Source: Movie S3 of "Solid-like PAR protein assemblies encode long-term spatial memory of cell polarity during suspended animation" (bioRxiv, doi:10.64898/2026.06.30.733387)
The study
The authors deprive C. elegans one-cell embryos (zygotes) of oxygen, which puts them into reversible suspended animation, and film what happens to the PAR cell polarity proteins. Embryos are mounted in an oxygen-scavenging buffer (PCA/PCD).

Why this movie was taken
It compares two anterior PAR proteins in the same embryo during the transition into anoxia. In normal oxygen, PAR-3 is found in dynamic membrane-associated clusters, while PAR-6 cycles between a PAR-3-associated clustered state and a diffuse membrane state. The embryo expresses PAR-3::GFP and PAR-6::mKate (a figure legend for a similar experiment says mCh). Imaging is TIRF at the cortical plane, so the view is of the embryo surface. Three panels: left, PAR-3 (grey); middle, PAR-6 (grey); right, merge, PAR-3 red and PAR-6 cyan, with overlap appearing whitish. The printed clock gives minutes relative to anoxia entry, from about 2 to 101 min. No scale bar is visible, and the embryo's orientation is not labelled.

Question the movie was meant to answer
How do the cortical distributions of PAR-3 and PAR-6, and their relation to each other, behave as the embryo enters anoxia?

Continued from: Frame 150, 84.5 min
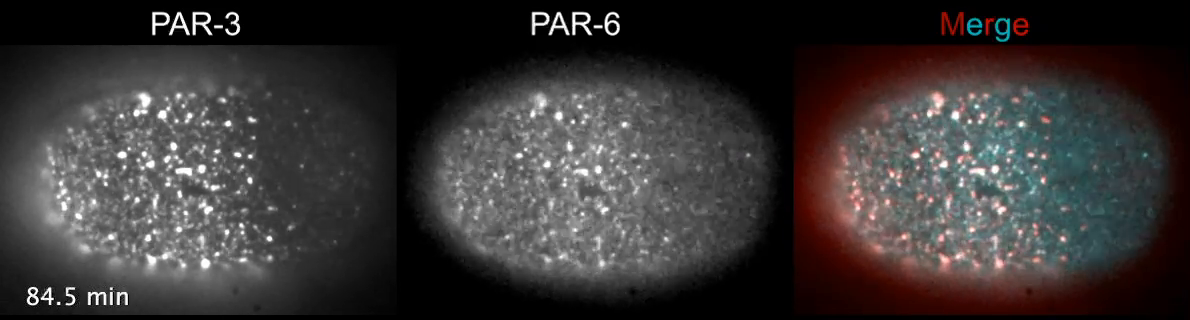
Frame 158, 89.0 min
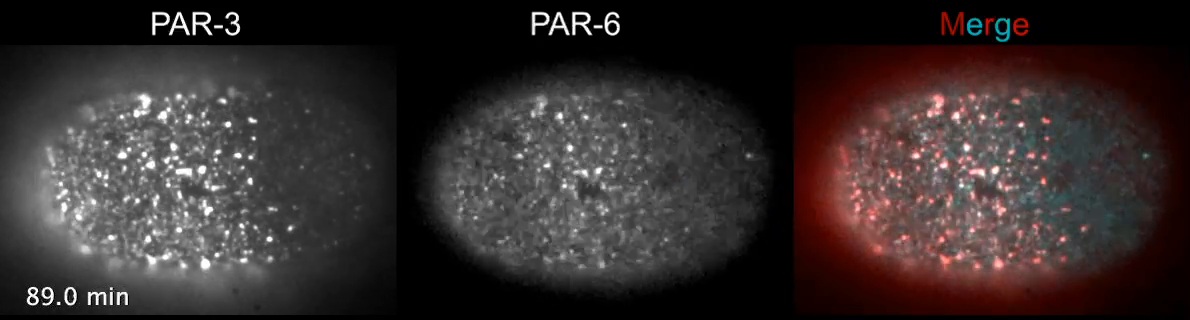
PAR-3 and PAR-6 clusters remain arrested over these four and a half minutes. The large PAR-3 clusters and the domain edge hold position. PAR-6 keeps marking the elongated group, its close neighbour and several other anterior clusters, so the association outlasts another swing in PAR-6 brightness. This persistence fits slow release from PAR-3 at low ATP, though slow replacement of molecules at fixed sites would look the same.

The gap beside the elongated group is still enlarging slowly, by about a tenth to a fifth in area, and remains empty of both proteins. A similar but shallower dark patch is now visible toward the anterior flank. Gradual local separation of the cortex from the coverslip would explain such patches, though an object beneath the membrane could too.

PAR-6 dims by 87.5 min, partly recovers by 88.5 min and is dim again at 89.0 min, in the posterior and between foci. The anterior foci weaken too, so the redder merge does not show a diffuse pool moving onto PAR-3. Whether this last fall is lasting loss cannot be judged from one frame.

PAR-3 puncta just beyond the lateral edge look clearer at 89.0 min, but fine PAR-3 texture sharpens across the anterior as well, so posterior exclusion need not be weakening.

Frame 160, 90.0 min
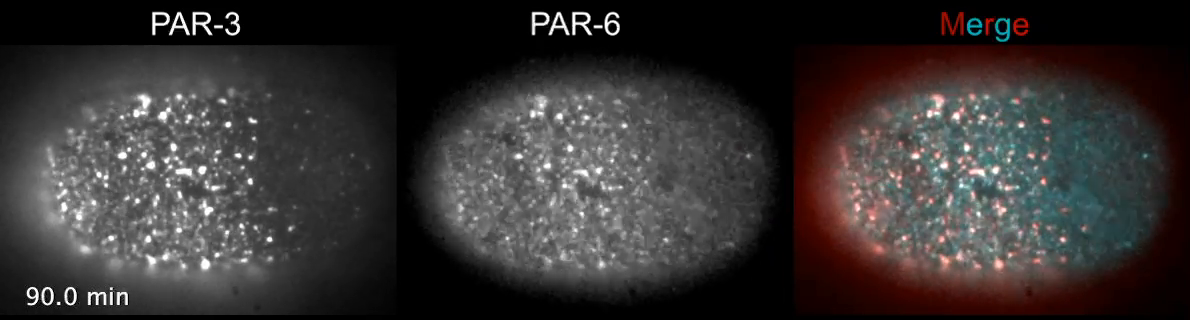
PAR-3 and PAR-6 remain arrested over this minute. The large PAR-3 clusters, the elongated central group and the domain edge hold position, and the puncta beyond the lateral edge become no clearer by eye, so posterior exclusion shows no obvious further sign of weakening.

PAR-6 brightens across the foci, the finer layer between them and the posterior by 90.0 min while PAR-3 stays steady. This answers the question left at 89.0 min: the diffuse signal had not been lost. So even a rise is better read as channel fluctuation than as new loading, and the paler merge does not show more PAR-6 on PAR-3.

PAR-6 still marks the elongated group and its close neighbour. The short row of PAR-6 foci beside the dark gap also sharpens from 89.5 min, along a small bar of PAR-3 that was already there. PAR-6 probably occupies this row throughout, with the weaker end showing only when the channel is bright or clean enough.

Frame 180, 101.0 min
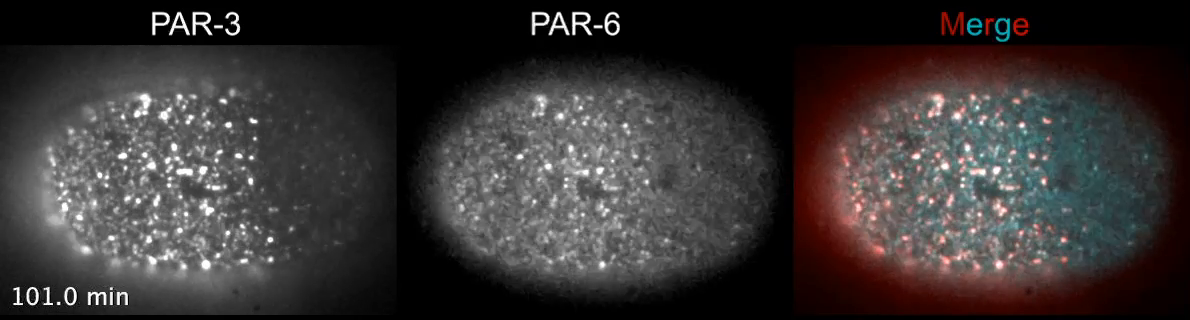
PAR-3 and PAR-6 clusters remain arrested through the end of the movie. Over these eleven minutes the large PAR-3 clusters, the elongated central group and the domain edge stay in place, and PAR-3 puncta spread little further into the posterior. Slow exchange and little movement probably preserve this polarised pattern without continued energy-dependent upkeep, though recovery of function would need reoxygenation to test.

PAR-6 still marks the elongated group, its neighbour and other large clusters, consistent with slow release from PAR-3. It also dims across the surface at 99.5 min and recovers by 101.0 min, so the diffuse signal reaching into the posterior persists too. If part of it is membrane-bound, partitioning onto PAR-3 is incomplete, but near-surface cytoplasm could account for much of it.

The gap beside the elongated group keeps widening, to about 7% of the embryo's length, and is empty of both proteins. The row of foci at its margin stays on its PAR-3 bar, its near end displaced slightly as the gap grows. A shallower dark patch just posterior to the PAR-3 edge also persists through the last swing, and PAR-3-channel haze is slightly lower there too. Local membrane lifting or an object under the cortex fits this better than selective clearing of PAR-6.

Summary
In oxygenated zygotes, PAR-3 oligomerises into anterior cortical clusters, while PAR-6/PKC-3 cycles between those clusters and a diffuse, CDC-42-bound membrane pool. Kinase activity and GTPase cycling need nucleotide energy.

At 2 min PAR-3 forms dense clusters behind a sharp edge, with PAR-6 finer, dimmer and mostly anterior. PAR-3 softens by 8.5 min, then coarsens into brighter clusters with darker gaps between them, mostly between 13 and 45 min and without visible flow, probably through local exchange or merging. PAR-6 gathers on the same clusters over nearly the same period: its overlap with PAR-3 is rising by 21 min, most of its strongest foci hold their sites from 26 min, and enrichment levels off near 60 min. From about 52 to 101 min the main clusters of both proteins and the PAR-3 edge barely move. PAR-6-channel signal also rises slowly over both domains, with flicker, for reasons this movie cannot settle. From about 63 min a gap lacking both proteins opens among the clusters and widens, probably by local membrane lifting or an object beneath.

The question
The movie answers this largely. PAR-3 stays anterior while its clusters coarsen and become nearly static (2, 27, 52 and 101 min), with only faint puncta slowly increasing beyond its edge. PAR-6 becomes stably enriched on those clusters as they grow (26, 39.5 and 52.5 min), so the two proteins become more tightly associated. PAR-6 signal outside clusters persists across the PAR-3 edge, but its apparent early spread mostly reflects general brightening above the display's dark cut-off.

It does not show how much PAR-6 changes state. Posterior PAR-6 may be largely near-surface cytoplasm, since midplane movies of other anoxic embryos show no posterior membrane rim. GFP bleed-through may add to the foci, though PAR-6::GFP in other embryos of the study also forms PAR-3-dependent clusters. Molecular exchange, kinase activity and CDC-42 binding are unmeasured, and this is one embryo.

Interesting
1. PAR-3 coarsening and PAR-6 gathering rise almost together, with half-rises near 21 min and 20 to 28 min. One fall in energy could drive both: without ATP, aPKC can stall on its PAR-3 site (PMC9793311), and less CDC-42-GTP would leave PAR-3 without its competitor. Other embryos of the study agree, as CDC-42 depletion strengthens anoxic PAR-6 clusters. Drug inhibition of PKC-3 in oxygen does the reverse (PMC5563072), so loss of ATP is not the same as loss of kinase activity. I am confident of the timing, not the cause. An ATP sensor and single-colour controls would test it.

2. A central, elongated PAR-3 group neither rounds up nor visibly fuses with its neighbour from about 52 to 101 min. The clusters may be gel-like or anchored to the cortex, rather than fluid. Persistence is firm, but the material state is a guess. FRAP, single-molecule tracking and actin disruption under anoxia could separate these.

3. The PAR-3 edge holds to 101 min, although in another embryo PAR-2 had largely lost its asymmetry by about 70 to 120 min. The edge may outlast mutual exclusion because PAR-3 hardly moves. Low mobility is not enough early on: in a cdc-42(RNAi) embryo, PAR-3 clusters fill the posterior within about 10 to 15 min of anoxia entry. CDC-42 may therefore protect the boundary until the clusters solidify. Imaging PAR-1 and a CDC-42 activity sensor, and removing CDC-42 before or after solidification, would test this.

